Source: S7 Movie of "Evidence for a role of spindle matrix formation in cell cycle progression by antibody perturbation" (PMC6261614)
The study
The authors film fluorescently tagged cell cycle proteins in living syncytial Drosophila embryos, whose nuclei divide in a shared cytoplasm. They ask how these proteins relate to the spindle matrix, a proposed assembly without a membrane around the microtubule spindle, using colchicine (depolymerises microtubules) or an injected antibody against the matrix protein Chromator.

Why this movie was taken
It follows Cyclin B-GFP (green), a mitotic cyclin, together with injected 70 kDa Dextran-TRITC (red). An intact interphase nuclear envelope keeps out proteins above about 40 kDa, so the dextran serves as a reporter of nuclear envelope permeability. The main text and the matching supplementary figure say the embryo was colchicine-injected; the movie's own caption does not mention it. Three panels, left to right: merge, green channel, red channel. Confocal time-lapse; the printed clock (h:min:s) runs from 00:04:25 to 00:11:05, 6 min 40 s in total, about 5 s per distinct frame (inferred). No scale bar; chromosomes and centrosomes are not separately labelled.

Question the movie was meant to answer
Where is Cyclin B-GFP relative to the nuclear regions over time without microtubules, and how does this compare with the dextran?

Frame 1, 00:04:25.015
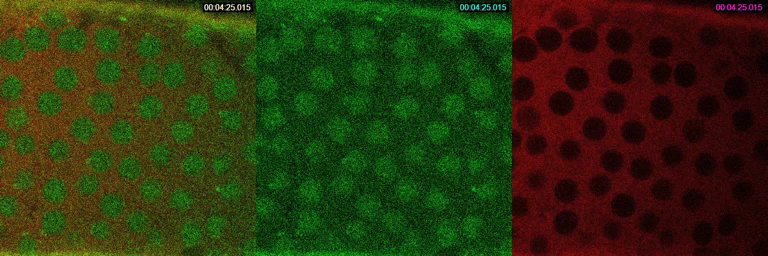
This is a syncytial Drosophila embryo, in which many nuclei share one cytoplasm near the cortex and cycle almost synchronously with no membranes between them. Cyclin B activates Cdk1 to drive mitosis. From other work, it is largely cytoplasmic in interphase, enters nuclei around prophase, associates with the spindle, and is degraded, at least locally, as mitosis ends. In fly embryos the nuclear envelope opens only partly at mitotic entry, leaving remnants and membranes around the spindle region. The experiment asks whether, with microtubules removed by colchicine, Cyclin B still gathers where the spindle would form once the envelope no longer holds it in, or spreads out as the inert dextran should.

At this moment the envelopes are still a working barrier: the 70 kDa dextran fills the cytoplasm but leaves each nucleus as a sharp-edged, round dark disc. Cyclin B-GFP is modestly enriched in those same nuclei, with plenty remaining in the cytoplasm. Because the fusion protein is also too large to diffuse in freely, this enrichment implies active import or retention, so the nuclei are probably in late interphase or prophase, before permeabilisation. Chromosomes are unlabelled, so condensation cannot confirm the stage, and nothing here independently shows that microtubules are gone.

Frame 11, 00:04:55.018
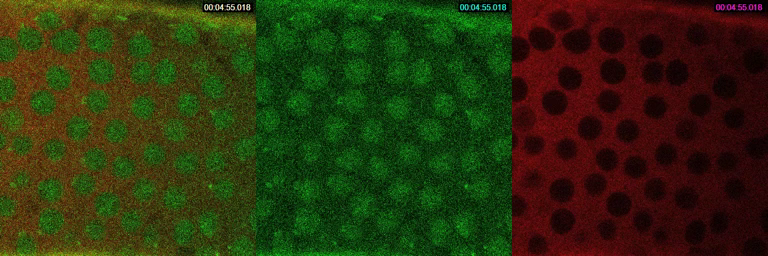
The nuclear envelopes hold throughout this half minute. Every nucleus in the focal plane still excludes the 70 kDa dextran with a sharp boundary, and none shows a progressive rise inside that would signal the start of permeabilisation. Cyclin B-GFP stays modestly enriched in the same nuclei, with no clear gain beyond the noise and no concentration into a smaller structure within them.

A steady excess of Cyclin B behind a closed barrier fits import balanced against export, or binding inside the nucleus, so the system is probably still waiting for Cdk1 activity to reach the level that opens the pores. This interval also sets the baseline for the experiment: as long as the envelope is intact, it could by itself account for Cyclin B's confinement, so nothing yet speaks for or against a spindle matrix. The nuclei shift slightly as a group while keeping their spacing, which could be cytoplasmic flow or drift of the embryo.

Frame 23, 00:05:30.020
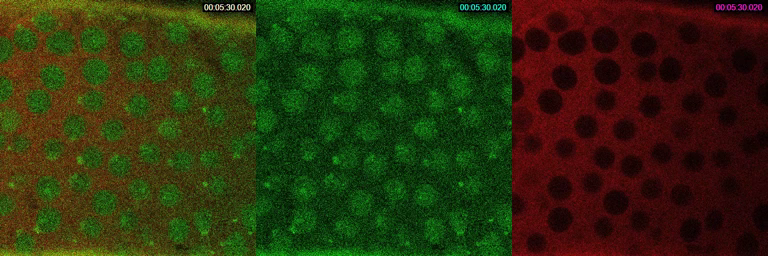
The nuclei are still sealed: the 70 kDa dextran stays out of them, so the embryo has not visibly reached permeabilisation. Cyclin B-GFP remains modestly enriched inside, edging up to about 1.5 to 1.6 times the cytoplasmic signal as the cytoplasm dims slightly. Some nuclei do look smaller and their dextran exclusion shallower around 00:05:15, but this is patchy and partly reverses between frames, as expected if the optical section shifts toward their caps rather than if dextran were leaking in.

What stands out more clearly is a second, small pool of Cyclin B, as compact spots just outside the edges of many nuclei. A few were already visible earlier; roughly twice as many are visible from about 00:05:05. Their number peaks at 00:05:15, when the nuclear profiles shrink, so focus adds to that peak, but most of the gain remains once the profiles recover, which suggests real recruitment. Their position suggests centrosomes, and in the paper's untreated Cyclin B-GFP embryo similar spots sit at the spindle poles, although no centrosome marker confirms it here. If they are centrosomes, this pool is held by binding outside the nucleus, independently of the envelope barrier.

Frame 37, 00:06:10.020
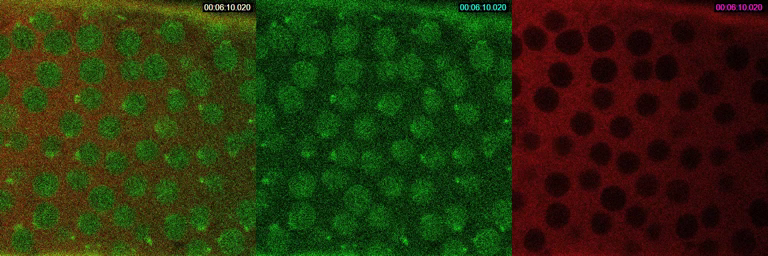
The nuclei remain sealed, and the compact Cyclin B-GFP spots at their edges persist: their number holds steady over this interval while they brighten only slightly, and they flicker as they pass through the thin optical section. Because the nuclear profiles stay the same size or grow a little meanwhile, the spots are a lasting pool and not a passing view of the nuclear caps.

If these are centrosomes, Cyclin B has probably accumulated there ahead of mitotic entry. In human cells, Cyclin B–Cdk1 is first activated at centrosomes in prophase, but this reporter shows only where Cyclin B is, not kinase activity. If colchicine has worked, the spots would also be held without microtubules.

Inside the nuclei, Cyclin B stays diffuse and steadily enriched, at about 1.6 times the surrounding cytoplasm, while the 70 kDa dextran remains excluded. The paler nuclei were already pale at the start and do not fill progressively, which fits sections near their caps rather than leakage. The spindle matrix question therefore remains untested.

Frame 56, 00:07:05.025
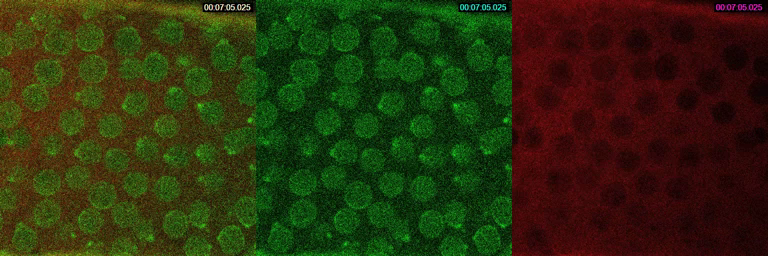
The nuclear envelopes are now losing their barrier function: from about 00:06:30 to 00:06:40, 70 kDa dextran seeps into the nuclei, and by 00:07:05 many are only faintly darker than the cytoplasm. This is real entry, not a focus shift, because the same nuclei keep their size and sharp outline in Cyclin B-GFP. The filling is gradual, reaching roughly halfway in about 25 s, which suggests pores opening, probably through Cdk1-driven pore disassembly, rather than envelopes rupturing. Nuclei toward one side of the field still exclude dextran, so entry into mitosis probably sweeps across the syncytium as a wave.

Cyclin B does not leave as dextran enters. It stays enriched throughout the nuclei, at about 1.6 times the cytoplasm, gains a brighter rim at their edges, and persists in the putative centrosomal spots, which reach their brightest around 00:06:45. The rim suggests binding at the envelope or its remnants. This is the first hint of retention beyond simple exclusion, but dextran has not fully equilibrated, and a Cyclin B–Cdk1 complex could escape more slowly or still be imported. A matrix is therefore possible, not shown.

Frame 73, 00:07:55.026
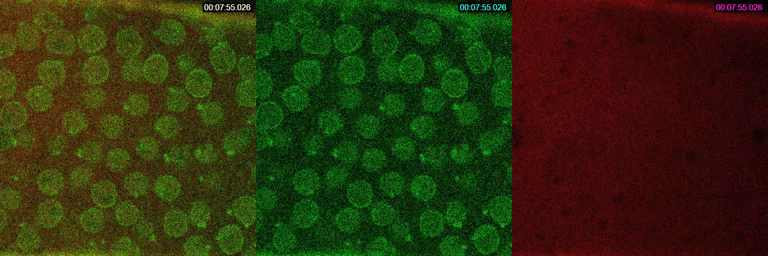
The nuclear envelopes have now lost their barrier function across nearly the whole field. The 70 kDa dextran finishes filling most nuclei by about 00:07:35, so complete filling takes close to a minute, and those toward the lagging side follow within 10 to 20 s, supporting a wave of mitotic entry. Two nuclei at opposite borders of the field are still dark beside neighbours that have filled, so a single wave does not explain every delay. Small dextran-poor patches persist inside some nuclear regions; Cyclin B is also dimmer in them, so they are probably condensed chromosomes clumped without a spindle, though chromatin is unlabelled.

Cyclin B-GFP does not follow the dextran to uniformity. It remains enriched throughout the same rounded regions, often with a rim, for some 20 s or more after dextran evens out. A closed envelope can no longer explain this, so Cyclin B is probably bound, to a matrix, to soluble partners too large to leave, or to membrane remnants; residual import is also possible. Its spread beyond the small dark patches argues against chromatin alone. The putative centrosomal spots persist, many now smaller. No spindle shape forms, consistent with colchicine, but it is still early.

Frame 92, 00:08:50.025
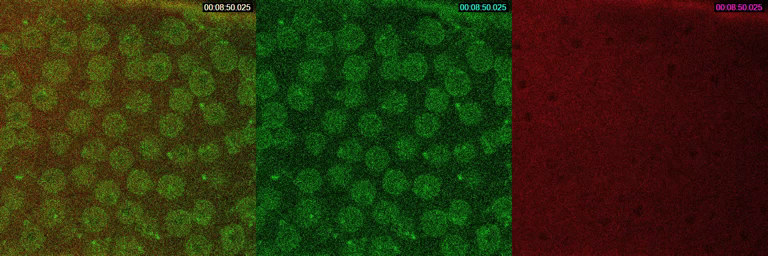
Cyclin B stays in the former nuclear regions for well over a minute after the dextran evened out in most of them. One late nucleus fills by about 00:08:10 and the last, at the opposite border, by about 00:08:50, leaving only the small dextran-poor patches, yet Cyclin B-GFP still marks rounded regions of about the same size, at about 1.6 times the cytoplasm. Slow escape of freely diffusing protein is now a weaker explanation, since dextran crossed the same boundary in about a minute. Binding to a matrix or to large partners fits better, although surrounding membranes could still hold back bigger complexes: in the paper's matching colchicine movie with an ER marker, membranes still wrap these regions after dextran has filled them. In other colchicine-treated fly embryos, free tubulin also accumulates about 1.6-fold in the nuclear space, alongside Chromator (PMC4114980).

The Cyclin B rim does change: it fades gradually, nucleus by nucleus, until most edges are soft. Cyclin B may be leaving the envelope, or the remnants may be reorganising. Because the interior pool outlasts the rim, it probably does not depend on it.

The regions neither elongate nor become spindle-shaped, and several putative centrosomal spots remain. With no obvious Cyclin B loss, the nuclei may be held in a prometaphase-like state by the spindle checkpoint, as colchicine does elsewhere.

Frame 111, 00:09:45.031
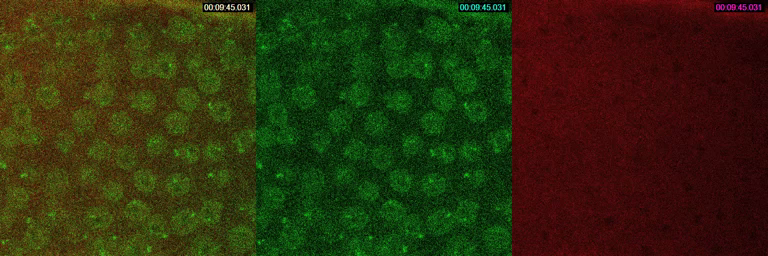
Cyclin B still concentrates in the former nuclear regions, now about two minutes after dextran evened out in most of them. That persistence further weakens slow escape as the explanation and favours retention by a matrix or large partners, though leftover membranes could still confine big complexes.

The pool is becoming less uniform. Its outlines soften, the regions look about a tenth narrower, and from about 00:09:15 brighter patches and small dark gaps appear inside more of them. Many gaps coincide with the dextran-poor patches, so they are probably clumped chromosomes excluding both; the brighter patches tend to lie on or beside the same dextran-poor places, which suggests chromosome-associated Cyclin B, perhaps at kinetochores, though neither is labelled. The narrowing could mean that a matrix is contracting around the chromosomes, as reported after colchicine in other fly embryos (PMC4114980), or that the optical section has moved.

Some regions, especially in one part of the field, fade toward the cytoplasmic level. This could be early Cyclin B loss or dispersal, but a shift in focus could contribute, since neighbours stay distinct; bleaching is a weak explanation, because total Cyclin B signal in the field changes only slightly. The putative centrosomal spots persist and no spindle forms, so a checkpoint-held, prometaphase-like state remains plausible.

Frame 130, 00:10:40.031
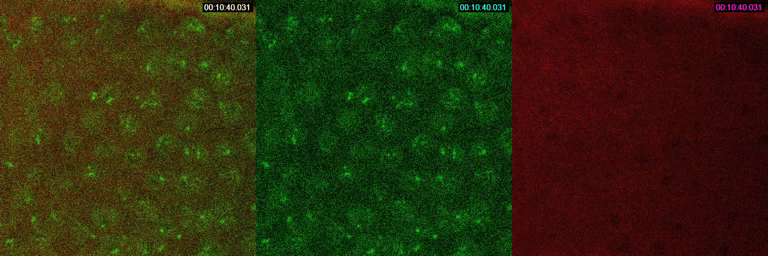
The diffuse Cyclin B pool in the former nuclear regions is now fading clearly. Over this minute most regions lose contrast and outline nucleus by nucleus, and the excess over the cytoplasm is down to roughly half of its earlier value; a few sink close to the cytoplasmic level, but most still stand out about three minutes after dextran evened out. Retention was therefore long-lived but is not permanent, or these regions are leaving the optical section.

Meanwhile, compact Cyclin B foci, singly, in pairs or in small clusters, stand out more, mainly because they keep their brightness while the diffuse pool around them fades. Most lie over the regions and tend to sit in dextran-poor places, so many are probably chromosome-associated, perhaps at unattached kinetochores, where Cyclin B is found in human cells (PMC6446853). In the paper's other colchicine embryo, with labelled chromosomes, late Cyclin B foci gather mostly on the chromatin. Those at the edges may still be centrosomes.

Cyclin B does not build up in the cytoplasm as the regions fade, and total signal in the field falls by about 6% while dextran stays nearly constant. Some of the lost pool may therefore be degraded locally, or may have moved out of the section; wholesale degradation is unlikely, because the cytoplasm keeps its level. With no spindle forming, a checkpoint arrest remains plausible.

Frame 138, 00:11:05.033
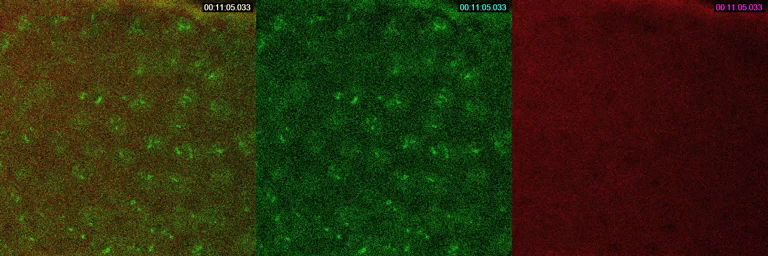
Little changes in these last 25 s: Cyclin B-GFP stays enriched in most former nuclear regions, by about a third over the cytoplasm, and bright in compact foci, while dextran remains almost even. The regions look weakest around 00:10:55 to 00:11:00 and recover a little at 00:11:05. Dextran dips and recovers at the same moments, so a moving optical section probably contributes to these last fluctuations, though overall the pool is still much weaker than minutes ago.

The foci look varied, with short bars, a brief arc and clusters of more than two within a single region. Two centrosomes cannot easily account for such clusters, so some foci are probably kinetochores or chromosome-associated Cyclin B; isolated spots at the edges may still be centrosomes.

The movie ends without a spindle, dextran-excluding nuclei re-forming or wholesale Cyclin B loss, consistent with checkpoint arrest. Cyclin B clearly outlasted the dextran barrier by minutes, which supports retention without a spindle but does not identify a matrix as what holds it.

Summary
In the fly syncytium, nuclei share one cytoplasm, and the nuclear envelope decides which large proteins mix. From 00:04:25 to about 00:06:30, sealed nuclei excluded the 70 kDa dextran while holding a modest excess of Cyclin B-GFP, about 1.5 to 1.6 times the cytoplasm, probably through import and binding. Compact Cyclin B spots, probably centrosomes, became more numerous beside the nuclei from about 00:05:05 and were brightest around 00:06:45. From about 00:06:30 to 00:06:40 dextran seeped in, half filling most nuclei by about 00:07:10, evening out by 00:07:35 and in the last laggard by 00:08:50, probably as Cdk1 activity dismantled the pores. Cyclin B did not follow: it stayed throughout the same rounded regions, with a transient rim, clearest around 00:07:05–00:08:05, that then faded. From about 00:09:15 the diffuse pool became patchy, and by 00:10:40 its excess had fallen by roughly half, although focus may have contributed. Bright foci then stood out, largely because the pool around them faded. No spindle formed, dextran-excluding nuclei did not return and Cyclin B was not lost wholesale, consistent with a checkpoint-held, prometaphase-like state.

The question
The movie answers partly. It is clear on location: Cyclin B-GFP is enriched in the nuclei while dextran is excluded (00:04:25, 00:05:30), and remains enriched there after dextran has evened out (00:07:55, still distinct in nearly all regions at 00:09:45). Because dextran crossed within about a minute while Cyclin B lasted more than three minutes longer, simple size exclusion by the envelope cannot easily explain its retention. By 00:11:05 the diffuse enrichment is weaker and foci are prominent, so retention is not shown to be permanent. Microtubule loss is inferred from the stated colchicine treatment and absence of spindles; in the paper's untreated embryo the rim stage gives way to Cyclin B-labelled spindles. A spindle matrix could hold Cyclin B, much as free tubulin gathers about 1.6-fold in the nuclear space of other colchicine-treated embryos (PMC4114980), but chromatin, large complexes and leftover membranes are not excluded.

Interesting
First, Cyclin B forms a rim as the barrier fails, then loses it before the interior pool fades. The untreated embryo shows a similar rim, so it is probably a normal step and not a colchicine effect. It may bind the envelope or pore remnants temporarily. I am fairly sure of the rim, unsure of its partner; co-imaging a nucleoporin and a membrane marker would test this.

Second, late foci include short bars, an arc and clusters within single regions, and tend to lie in dextran-poor places. In the paper's colchicine embryo with labelled chromosomes, late foci gather on chromatin while separate spots stay at the region's edge. Some are therefore probably Cyclin B on unattached kinetochores, as in human cells (PMC6446853), others centrosomes. I am fairly sure there is more than one kind; kinetochore and centrosome markers in z-stacks would separate them.

Third, permeabilisation generally reaches one side of the field later, as in a mitotic wave that does not need microtubules, though uneven colchicine or dextran injection could contribute. Two nuclei at opposite borders, however, stay sealed well after their neighbours, the last by over a minute, which suggests that each nucleus also sets its own timing. I am confident of the delays, less of their cause; a Cdk1 activity sensor with varied injection sites would test it.

